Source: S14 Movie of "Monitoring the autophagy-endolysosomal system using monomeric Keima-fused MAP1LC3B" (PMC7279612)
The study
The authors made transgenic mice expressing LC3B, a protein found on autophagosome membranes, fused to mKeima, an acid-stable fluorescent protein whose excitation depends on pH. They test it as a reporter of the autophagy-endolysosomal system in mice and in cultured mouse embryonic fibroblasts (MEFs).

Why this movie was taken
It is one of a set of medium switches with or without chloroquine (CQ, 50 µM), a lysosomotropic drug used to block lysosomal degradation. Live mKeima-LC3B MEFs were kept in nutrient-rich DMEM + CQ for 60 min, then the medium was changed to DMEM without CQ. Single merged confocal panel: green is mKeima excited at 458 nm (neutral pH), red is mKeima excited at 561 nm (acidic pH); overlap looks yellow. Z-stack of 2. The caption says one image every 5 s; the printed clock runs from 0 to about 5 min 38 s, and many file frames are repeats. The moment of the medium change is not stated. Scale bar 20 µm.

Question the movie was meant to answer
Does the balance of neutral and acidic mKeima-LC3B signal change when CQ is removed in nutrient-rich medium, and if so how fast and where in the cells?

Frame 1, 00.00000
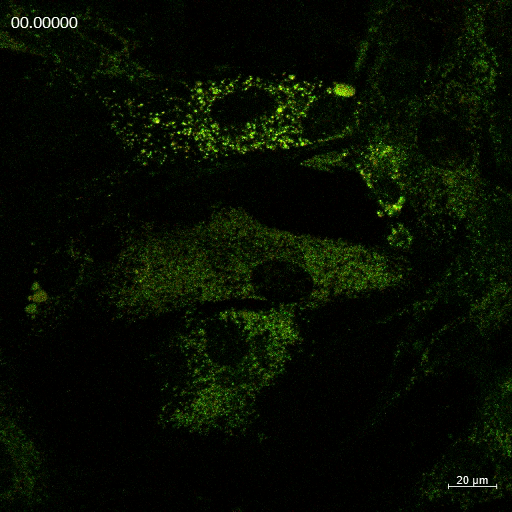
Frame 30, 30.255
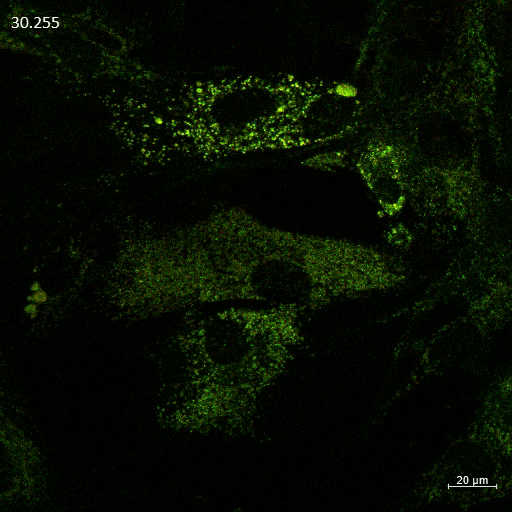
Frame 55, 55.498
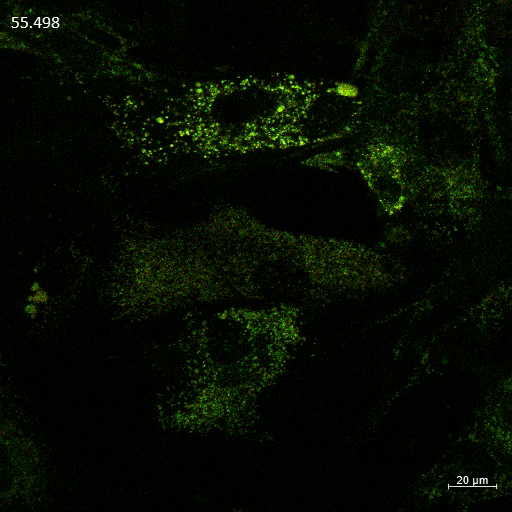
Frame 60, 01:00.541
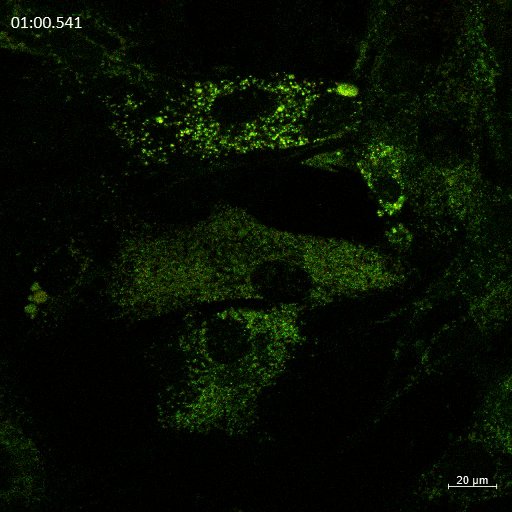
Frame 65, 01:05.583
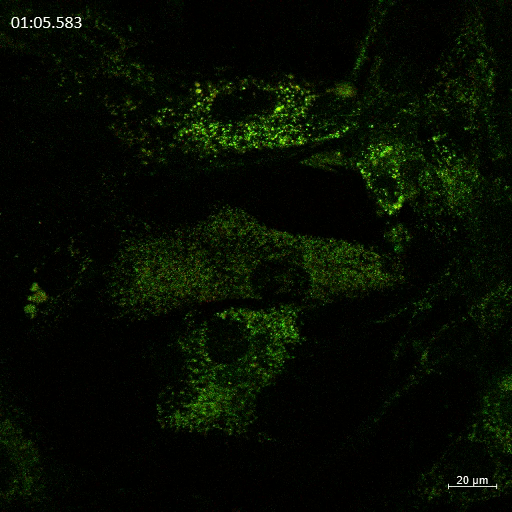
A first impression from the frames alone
Many puncta may carry mKeima-LC3B on the cytosolic face of drug-swollen endolysosomes, so they cannot report lumen pH. Seen: abundant puncta stay neutral or overlapping throughout, and their ratio changes by about the same fraction as the diffuse reporter. Established: chloroquine and similar drugs can trigger V-ATPase/ATG16L1-dependent conjugation of LC3 to single endolysosomal membranes (CASM), which is distinct from autophagosome formation. LC3 attached there faces the cytosol. Inference: if many puncta arose this way, their mKeima would follow cytosolic pH even while the lumen re-acidifies. That would explain the parallel drift and the missing acidic class without retained drug or failed fusion. The background and notes consider only unfused autophagosomes and buffered lumens.

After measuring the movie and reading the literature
Parallel ratio drift does not reveal reporter position
After chloroquine was washed out in rich medium, a pH reporter shifted by about a quarter in all five cell regions measured, but companion movies show similar spots before the drug and strong reddening after washout into another medium, so the drift is no evidence that the drug placed the reporter on the outer face of the spots.

Nothing in these movies can show which face of a membrane carries the reporter. That needs genetics, a non-lipidatable reporter or protease protection.

The observation itself is real. After chloroquine is removed in rich medium, the acidic/neutral ratio, flat beforehand (36), rises in 5 of 5 cell regions: x1.24-1.30 overall and x1.22-1.27 for puncta (39). Almost no spot becomes strongly acidic. Every class of pixel rises alike, x1.25-1.32 (26).

The proposed reason is that many spots are drug-induced single-membrane LC3 with the reporter facing the cytosol. Chloroquine is an established inducer (34, 37). Three comparisons fail to support that reading here.

First, such spots do not need the drug. In S10, before chloroquine, 5 of 5 punctate regions held acidic puncta (1.23-1.49); with drug they fell to 0.51-0.56 with little change in number. S13 agrees in 5 of 5 (39). At equal brightness, one smooth S10 cell was far more neutral than the punctate cell beforehand (36, 39). Some reporter therefore saw low pH; that it lay in lumens is inference.

Second, spots are not locked after 60 minutes of drug. In S15, washed into EBSS, 7 of 7 regions rose 2.4-2.6-fold; with drug kept on (S16), 0 of 3 kept a rise (39), apart from a brief ~20% transient (36).

Third, the comparator is weak: the 'diffuse' neighbour is granular with a dark nucleus (23), whereas soluble EGFP-LC3 is nuclear-enriched (35).

Several measurements count against my account. Both smooth reference cells, one per movie, also fell by about half with chloroquine, and four of five S10 regions had only 7-15% of maxima above 1.2 (39). In S15 nuclei and dim pixels also rose about two- to threefold (23, 26), so cytosolic pH or haze contributes. In drugged cells, nucleus and cytoplasm of equal brightness often read alike (25). Fig 6A shows more lipidated reporter with chloroquine by 1 h, in EBSS, and mostly form I (40), which suits CASM as well as blocked degradation. S10 covers minutes of drug, not an hour.

I therefore hold at about 55% that these are mostly compartments of the kind present without drug, neutralised in place and little restored in DMEM within four minutes, with a field-wide shift of untested cause on top. CASM as the main reason is about 15%.

The paper plots this condition as nearly flat in Fig 9E, beside the EBSS response in 9F (5), and its Discussion allows LC3 vesicles other than autophagosomes (20). The caution is known in the field (34, 37); only its application to this data set is left as new, and it remains untested.

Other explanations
(1) CQ-induced CASM puts much of the punctum reporter on the cytosolic face and so explains the drift: ~15%. For: CQ is an established inducer (34, 37); Fig 6A LC3-II rise with CQ (40); near-uniform response in S14 and S15 (26); in CQ, nucleus and cytoplasm at equal brightness read alike (0.398 vs 0.406 in the main large cell; 0.180 vs 0.221 in S16), though not in cell3 (0.243 vs 0.312) (25). Neutralised lumens fit these too. Against: puncta without CQ in 10 of 10 punctate regions of S10 and S13; no increase of number or size detected in S10 (autocorrelation half-lag 1.89 > 1.96 px; weak, ~0.4 um/px) (25, 39). Neither excludes CASM added during 60 min. (2) A general cytosolic pH change, whatever the origin of the puncta: ~20%. mKeima pKa near 6.5 is recalled, not looked up; on it x1.25 is about 0.1 pH unit and x2.5 about 0.4. For: uniform fold, including nuclei; LC3-I as main band (40). Against: S13 smooth cell, after 60 min EBSS, 0.58 whole while punctate regions were at 2.0-3.0 (39), one cell only. (3) Instrument, focus or bleaching: ~10%. For: uniform fold; brightness-dependent ratio. Against: flat before the exchange; S16 shows no sustained punctum rise; red rises 6.1 > 7.3 while green falls 13.1 > 12.5, so green bleaching alone cannot give it (36).

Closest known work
Nearest: PMC11361636 (opened in passages, 34): chloroquine raises lysosomal pH and induces V-ATPase-ATG16L1 LC3 lipidation, and such drugs are also used in autophagy work. Same drug and caution; no mKeima-LC3B or washout. PMC5813257 (opened in passages, 37): CQ and monensin lipidate LC3 on single endolysosomal membranes; ATG16L1 WD40/K490 is required, also in MEFs. Supplies the proposed test. PMC2843706 (opened in passages, 35): soluble EGFP-LC3 is ~1.8-fold nuclear-enriched, so a dark-nucleus cell is a doubtful soluble reference; other fusion and cells. Abstracts only: PMC9082624 (27), PMC10561555 (29), PMC8205096 (lumenal pH sensor, 33). Left as new: only the application of the known caution to this data set and the near-uniform fold across pixel classes; no retrieved paper tests mKeima-LC3B topology after CQ.

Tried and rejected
First boxes for some main-movie cells were misplaced (16); redone from a ratio map (22, 23, 39). Same-frame punctum selection is noise-biased; replaced. 'Puncta more acidic than soluble pool in CQ' (0.68 vs 0.26; S16 0.475 vs 0.184) shrank or vanished at matched green (25) and is not used against CASM. My earlier statement that smooth reporter hardly changed with CQ is withdrawn: both smooth regions fell by about half (39). Nuclear ratio in S15 is limited by haze. S9 colour split was too motion-affected to settle topology (24, 26). Phenol-red/optical cause of the S15 jump: background fell alike in S16 (1.28 > 0.43) with no sustained jump (23).

